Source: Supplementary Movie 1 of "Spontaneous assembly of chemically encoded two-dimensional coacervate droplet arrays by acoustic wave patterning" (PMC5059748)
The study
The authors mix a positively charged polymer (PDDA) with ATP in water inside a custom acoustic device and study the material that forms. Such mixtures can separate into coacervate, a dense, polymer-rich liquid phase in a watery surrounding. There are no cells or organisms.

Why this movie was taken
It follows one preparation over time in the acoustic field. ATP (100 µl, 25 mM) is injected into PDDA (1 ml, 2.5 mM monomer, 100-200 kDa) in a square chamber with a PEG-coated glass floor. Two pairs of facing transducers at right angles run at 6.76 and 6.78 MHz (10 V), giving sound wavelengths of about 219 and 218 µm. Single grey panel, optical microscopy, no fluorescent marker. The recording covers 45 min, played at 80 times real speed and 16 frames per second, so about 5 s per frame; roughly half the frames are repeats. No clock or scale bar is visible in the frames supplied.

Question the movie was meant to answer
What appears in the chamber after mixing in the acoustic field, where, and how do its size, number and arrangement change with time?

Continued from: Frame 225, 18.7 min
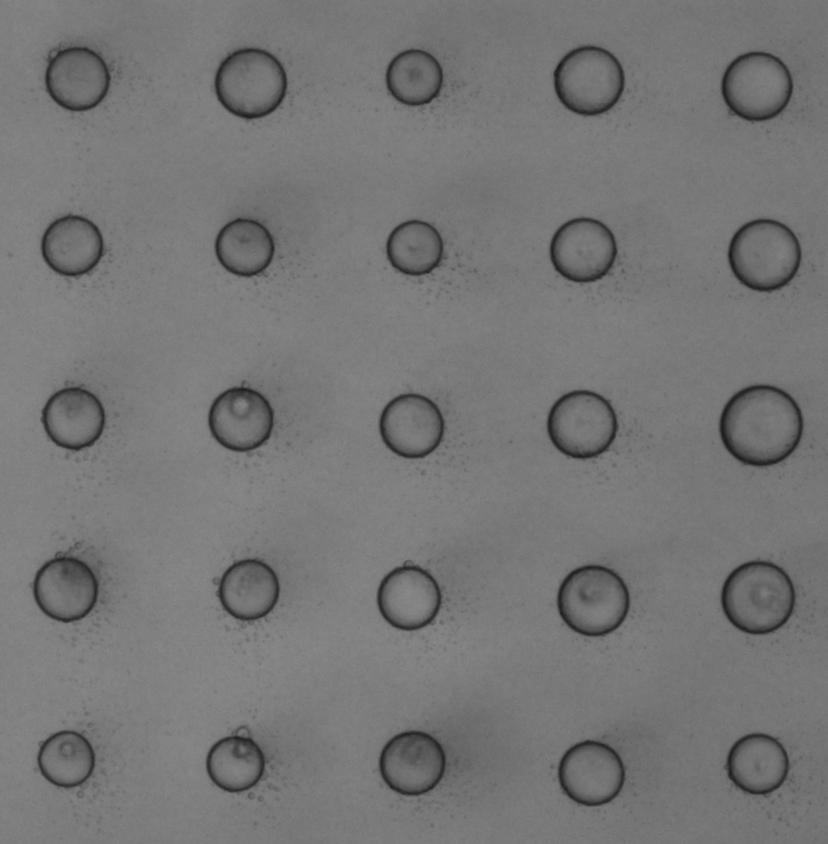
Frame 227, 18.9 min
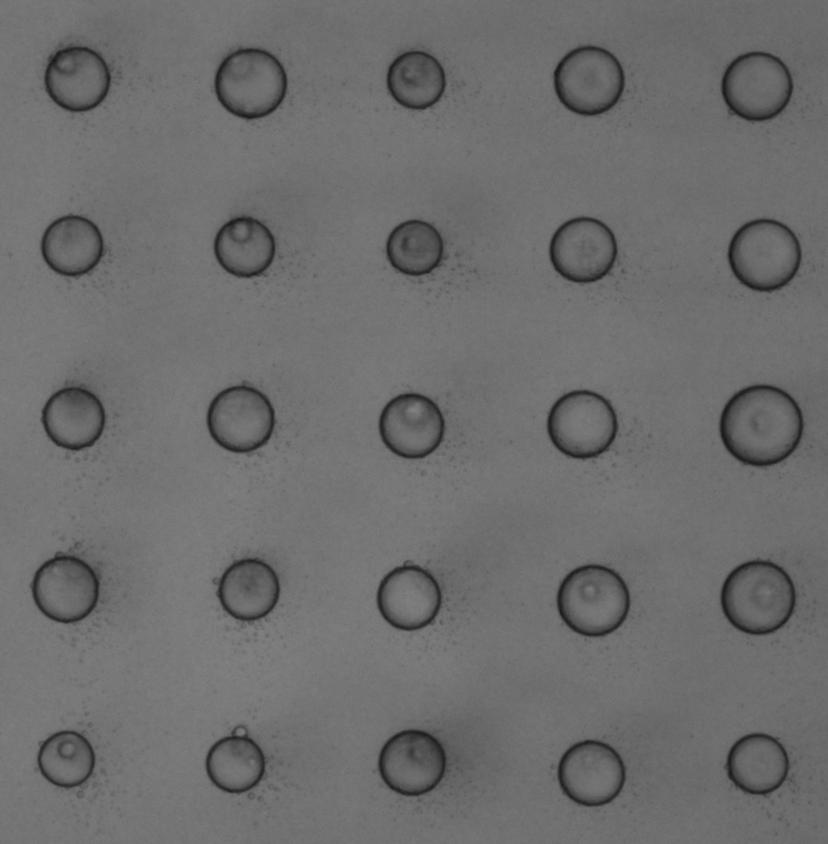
Coacervate is reaching the traps as short haze-to-ring-to-merger cycles, with all 25 sites holding. In the fourth row, first column, dark haze gives way to a bright ring in about 5 seconds. One step later the ring is gone, and the droplet has widened steadily over both steps, to roughly 42 from 41 µm (assumed spacing). In the third row, second column, a ring turns to a smudge, then the host clears and widens by nearly 2 µm, mostly in the last step.

Each gain is about a tenth in volume, only just measurable, yet larger than a ring that wide should supply. Hazy material probably joins too, or the host acts as a lens and makes the overlying droplet look small.

In the bottom row, second column, the overlapping ring dims to a smudge, so its merger is not certain, while the satellite touching outside remains: side contacts still drain slowly. New rings at several sites lie toward the top row, hinting that streaming delivers coacervate from a preferred side.

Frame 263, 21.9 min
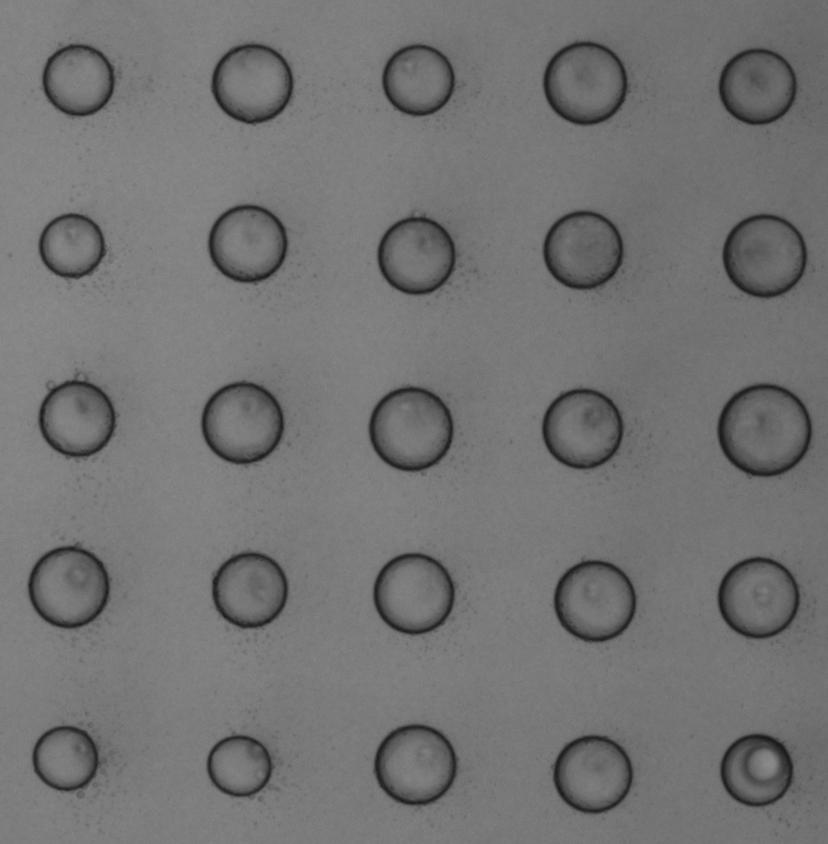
Coarsening is now the fastest so far, and almost all of it is supply to existing traps: all 25 sites hold, every main droplet widens, and none shrinks to feed another. Mean diameter rises from about 42 to 49 µm (assumed spacing), adding roughly 60% in volume if shape is kept. The volume added per minute is nearly three times that of 15-19 minutes, which would fit material released when the hazy bands along the rows broke up.

The second-row centre gains most, from about 36 to 49 µm. A bright-centred ring there lasts about half a minute, until 20.0 minutes, and is gone one step later with the host wider; a second, at 20.4, lasts only one step. Both fit overlying droplets merging. In the bottom-right trap, two rings vanish within a step of being seen, but a third enlarges from 20.8 minutes and is still unmerged, so its droplet is probably gathering material or coming closer, with slow film drainage delaying fusion.

Late-growing traps catch up, leaving many droplets near 48-52 µm. The two leftmost bottom-row droplets and the second-row, first-column one lag at 40-41 µm, so supply remains uneven. The second-column lagging site has lost its side satellite, probably by fusion, while fine grains around many droplets remain unabsorbed.

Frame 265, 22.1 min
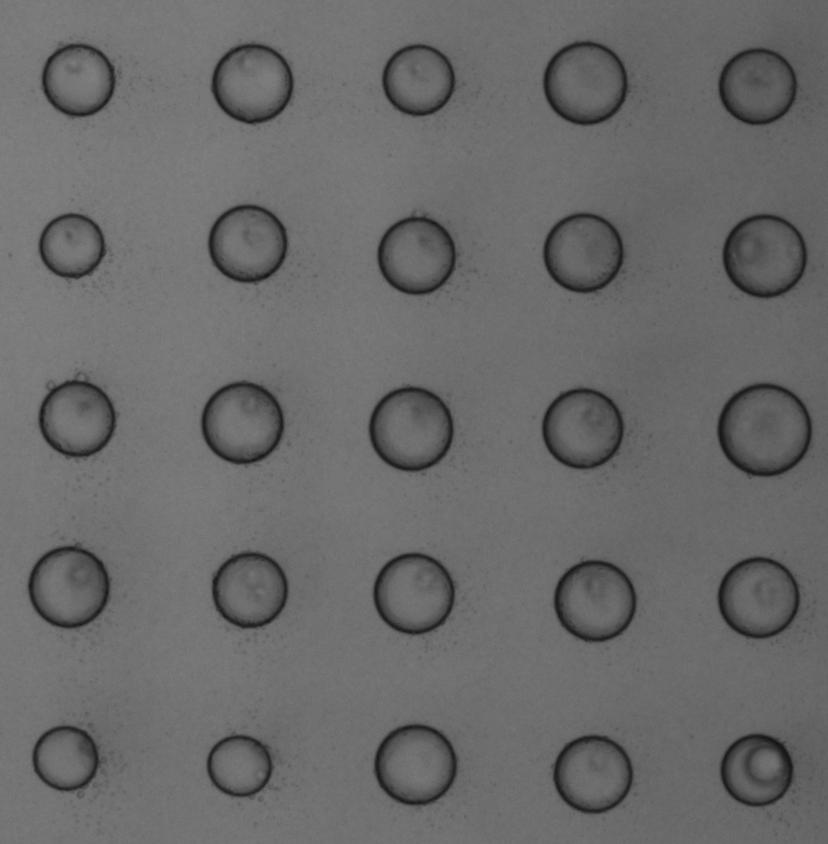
The lattice is in a routine feeding step: all 25 sites hold, and small parcels of coacervate seem to join individual droplets within seconds. In the fourth row, rightmost droplet, a bright ring is gone after about 5 seconds and a fainter one forms by the next step. The fourth-row centre goes from clear to smudge to ring, while the bottom-row centre loses its ring and stays clear. None of these hosts widens measurably, so the parcels are probably tiny, though movement through focus could mimic some of the turnover.

The second-row, fourth-column droplet moves rather than grows. As its dark haze clears, its lower edge advances about 2 µm (assumed spacing) and its upper edge follows by about 1.3 µm, with its width unchanged. It has therefore slid about 1.6 µm within one step and gained at most a few percent in volume, perhaps because a small merger nudged or freed it.

The large ring in the bottom-right trap remains, with a dimmer centre, so that overlying droplet has still not merged. Its persistence beside the rapid turnover elsewhere suggests that contact time varies widely, perhaps with how fast the intervening film drains.

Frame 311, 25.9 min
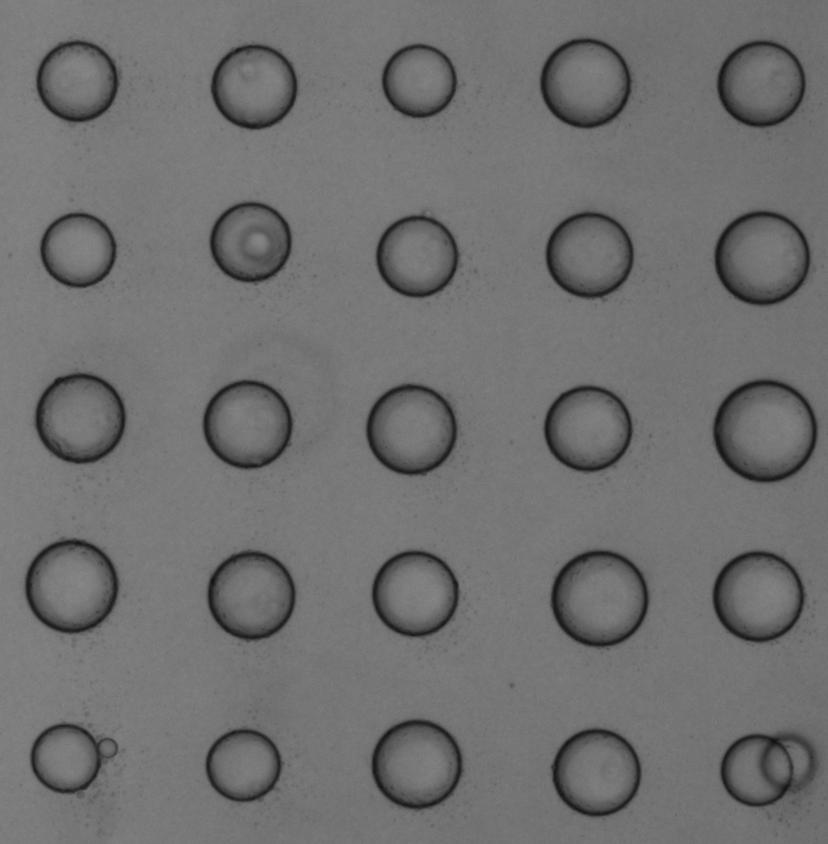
Coacervate is now arriving partly as large droplets from above. In the bottom-right trap, the enlarging ring proves to be a separate droplet: from 24.0 minutes it slides partly off its host, about 34 µm wide (assumed spacing), its blurred rim suggesting a different height. The host stays at 45-46 µm, so about five minutes of overlap has not produced fusion; this ring was not a vacuole.

Other overlying droplets merge almost at once. On the second-row, first-column droplet a large hazy one, overhanging the edge, is seen in a single step at 22.8 minutes; one step later the host is 47 instead of 41-42 µm, as a partner of roughly 30 µm would produce. The fourth-row, fourth-column droplet widens from 52 to 61 µm, its last gain coming as a large ring is lost at 25.3 minutes. A faint halo between traps is probably another droplet, high above focus.

All 25 sites hold as mean diameter rises from 49 to 54 µm, about a third in volume. The volume added per minute is about 70% of that at 19-22 minutes, and most hosts have cleared, so supply may be waning, though earlier lulls were temporary.

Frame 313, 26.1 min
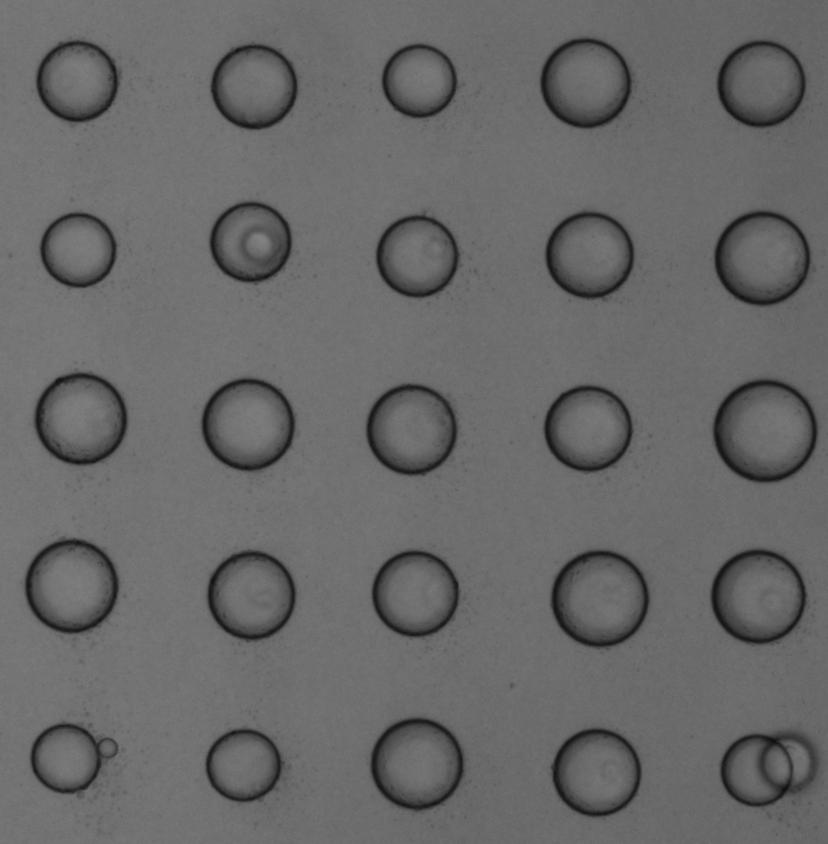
Large droplets are still falling into the traps, one at a time. The faint halo, partly over the third-row, second-column droplet, vanishes within about 5 seconds as that host widens from roughly 56 to 58 µm (assumed spacing). That gain matches a droplet near 27 µm. If coacervate is about 10% denser than water, such a droplet would sink some 200 µm in 5 seconds, so arrival from far above focus and fusion in one step are plausible.

Haze darkens the bottom-row centre and the fourth-row, rightmost droplet, and one step later both are wider, by about 1 and 2 µm. In the third row, first column, a ring comes and goes with a gain of about 1 µm.

Contact time still varies widely: the second-row, second-column ring, the bottom-right overlapping pair and the bottom-left satellite all remain unmerged. All 25 sites hold. Gains this unequal show that the supply now comes as separate large parcels, so 10 seconds cannot tell whether it is declining overall.

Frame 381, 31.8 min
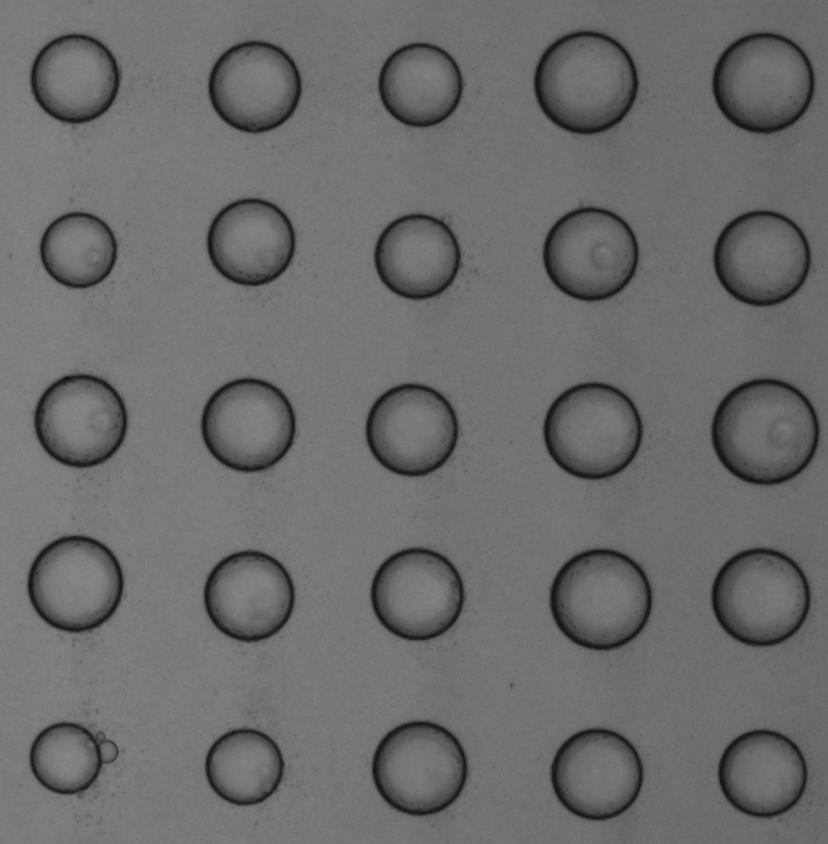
Supply to the traps is now declining, although large droplets still arrive. Mean diameter rises from about 54 to 58 µm (assumed spacing), roughly 20% in volume over nearly six minutes. The volume added per minute is a little over half that of 22-26 minutes, so the waning continues.

The bottom-right pair finally fuses between 28.3 and 28.4 minutes, within two steps. The new droplet, near 52 µm, matches the summed volumes of host and partner, the best evidence yet that overlying droplets feed growth. Contact had lasted about seven and a half minutes; a later overlying droplet on the same host, by contrast, is gone within one step at 29.1, leaving it near 55 µm. In the third row, fourth column, an overlying droplet enlarges while its host stays near 56 µm, then merges in that same step, leaving about 61 µm. The top-row, fourth-column droplet jumps from 57 to 63 µm in about half a minute, in two steps, each just after a large overlying droplet is seen.

All 25 sites hold and most droplets clear. The bottom-left droplet barely grows, its satellites still unmerged, so touching alone does not ensure fusion.

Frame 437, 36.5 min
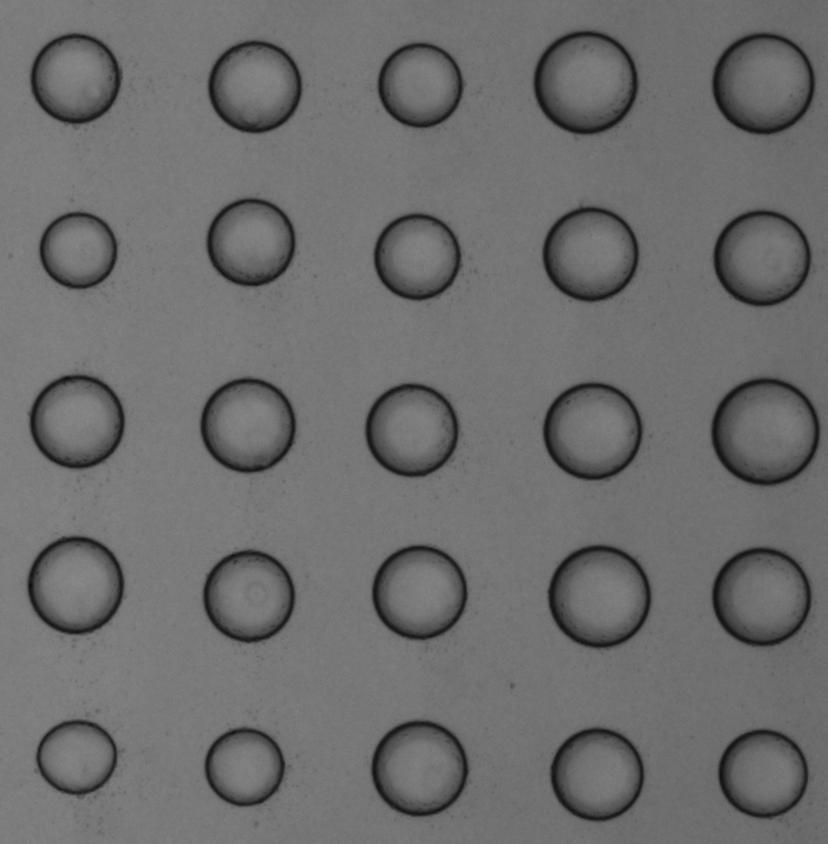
Growth has nearly stalled, probably because little suspended coacervate remains to feed the traps. All 25 sites hold, and mean diameter rises by less than 1 µm, from about 58 µm (assumed spacing), only a few percent in volume. Small rings still form and vanish, but most hosts barely widen. The second-row, fourth-column ring persists past 34 minutes, then merges or leaves focus without measurable growth of its host, as expected for so small a parcel.

The clearest event is at bottom left, where satellites in contact since at least 26 minutes fuse within a single step at 33.5 minutes. The main droplet shifts about 7 µm toward them and at once becomes egg-shaped, roughly 51 by 46 µm, then holds that shape for three minutes. Its leading edge has advanced over the satellites' position, while its opposite edge has receded about 4.5 µm, so floor pinning at the satellites' old position is likely. PDDA/ATP droplets made the same way adsorb strongly to PEG-coated glass (PMC6658542). The visible satellites held only about 3% of its volume, so it has probably flattened or gained hidden material. My earlier evidence against pinning therefore does not apply to every site.

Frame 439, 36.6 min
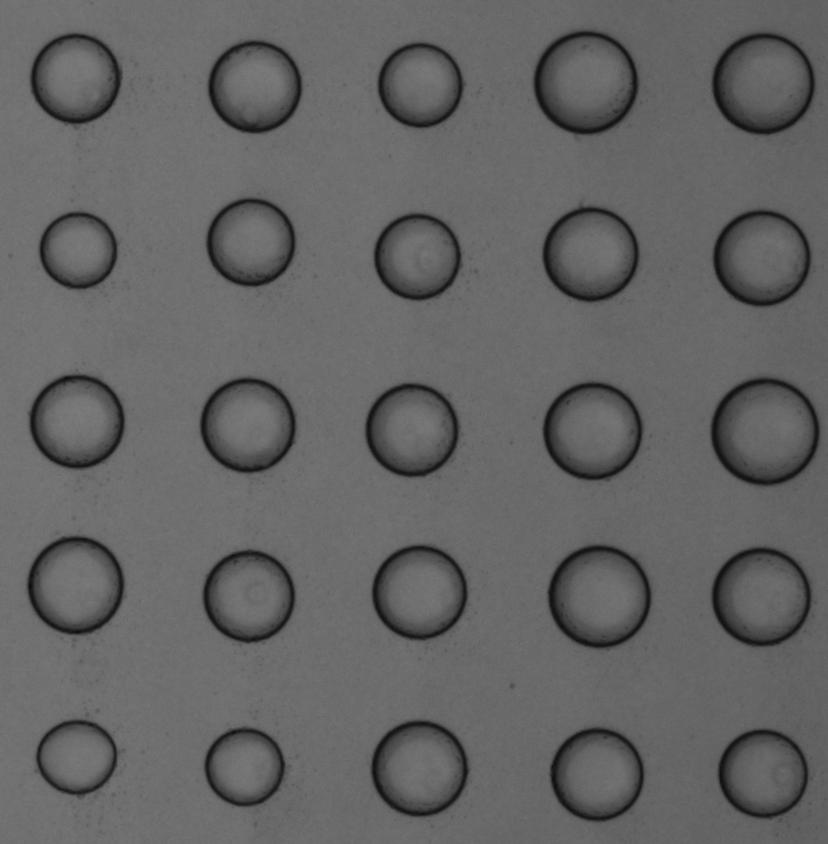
The traps are still receiving coacervate, but only in parcels too small to enlarge them measurably. All 25 sites hold, and no main droplet changes width or position over these roughly 10 seconds. A ring appears in the bottom-right droplet within the last 5-second step, and another becomes distinct at the second-row centre. The faint ring in the second-row, first-column droplet is lost, while the one in the fourth row, second column stays in place but loses contrast.

If these are overlying droplets, as before, the bottom-right one is about 13 µm wide on a 55 µm host (assumed spacing) and would add only 1-2% in volume. Their turnover suggests the supply is nearly used up but not exhausted, though small focus shifts could contribute. The overall dimming is probably illumination, not new turbidity.

The bottom-left droplet stays egg-shaped, consistent with lasting floor pinning, and the fine grains around many droplets remain unabsorbed.

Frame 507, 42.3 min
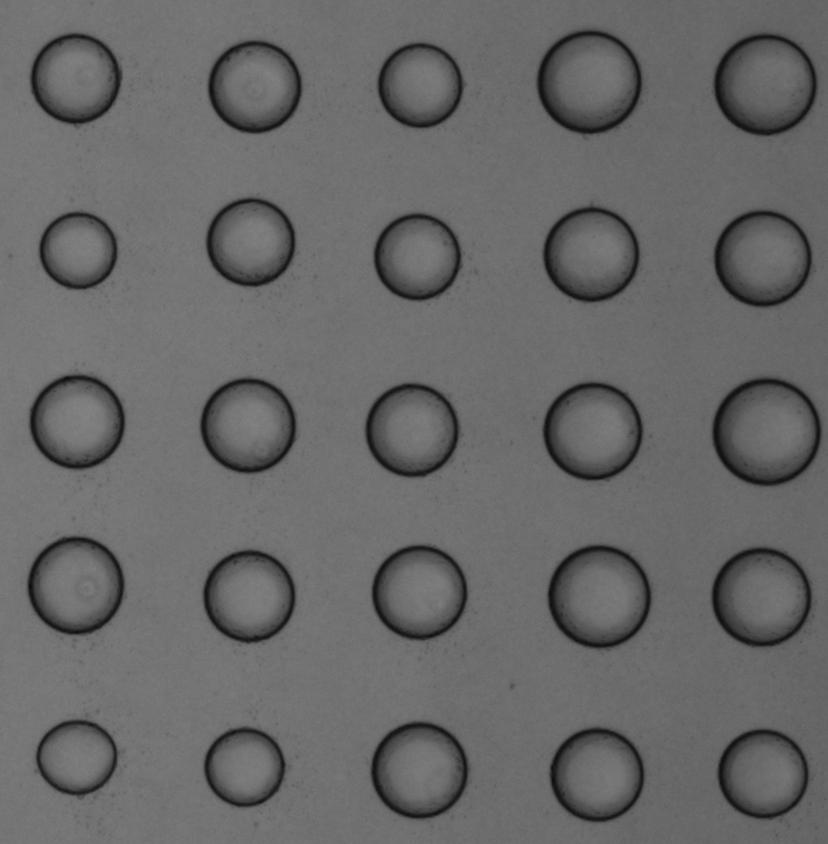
Growth has reached a plateau: all 25 sites hold, and no main droplet measurably widens or shrinks over nearly six minutes. Parcels still arrive, but too little material remains to matter. In the bottom-row centre, a ring present from 37.6 minutes becomes more distinct by 40.4 and is gone by 41.4. Its droplet, probably about a third as wide as the host, would add only about 4% in volume, or 1% in width. The rings in the fourth row, second and fourth columns also vanish, while the first-column one persists.

Volumes still differ nearly threefold, from about 49 to 68 µm across (assumed spacing), yet small droplets lose nothing to large ones. Ripening through the liquid is therefore negligible on this timescale, probably because the long PDDA chains rarely leave the coacervate. With the traps preventing contact, unequal feeding histories are preserved as unequal sizes.

The bottom-left droplet stays egg-shaped, while a grain creeps several micrometres around the second-row, fourth-column droplet, perhaps carried by weak streaming.

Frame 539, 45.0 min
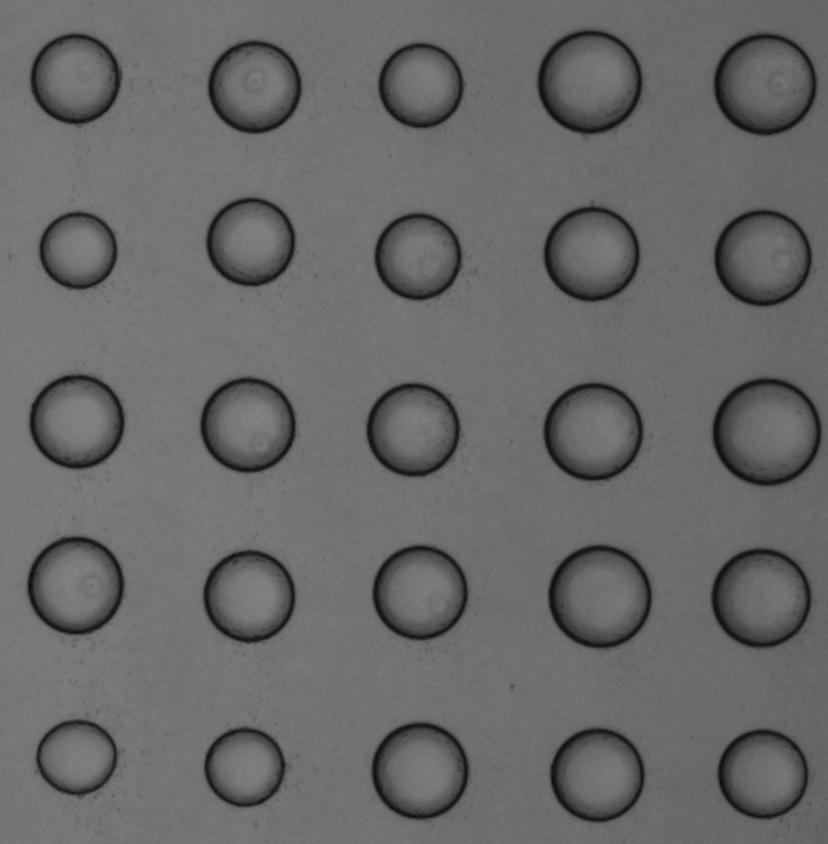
The droplet array ends the recording at its plateau: all 25 sites hold one main droplet, and none measurably widens, shrinks or moves.

A trickle of coacervate still seems to reach the traps. A faint ring persists in the third-row, second-column droplet, one becomes distinct at the fourth-row centre by 44.1 minutes, another in the top-right droplet by 44.4, and one at the second-row centre only at the end. They appear at different times while the main outlines stay equally sharp, which favours separate arrivals over one focus shift. Each, about 13 µm across (assumed spacing), would add only about 1% to its host's volume.

The fourth-row, first-column ring persists but shifts about 3-4 µm, as an unmerged overlying droplet probably could, sliding on its drainage film.

Near-equal spacing along both axes, kept for over 40 minutes, fits trapping at pressure nodes. But there is no sound-off test here, and the still egg-shaped bottom-left droplet suggests floor adhesion. In other work, PDDA/ATP arrays formed at these frequencies over at least 30 minutes stayed in place, even under stirring, after the sound was off, because they had adsorbed to the PEG-coated glass (PMC6658542). Sound probably placed the droplets and adhesion now helps to keep them.

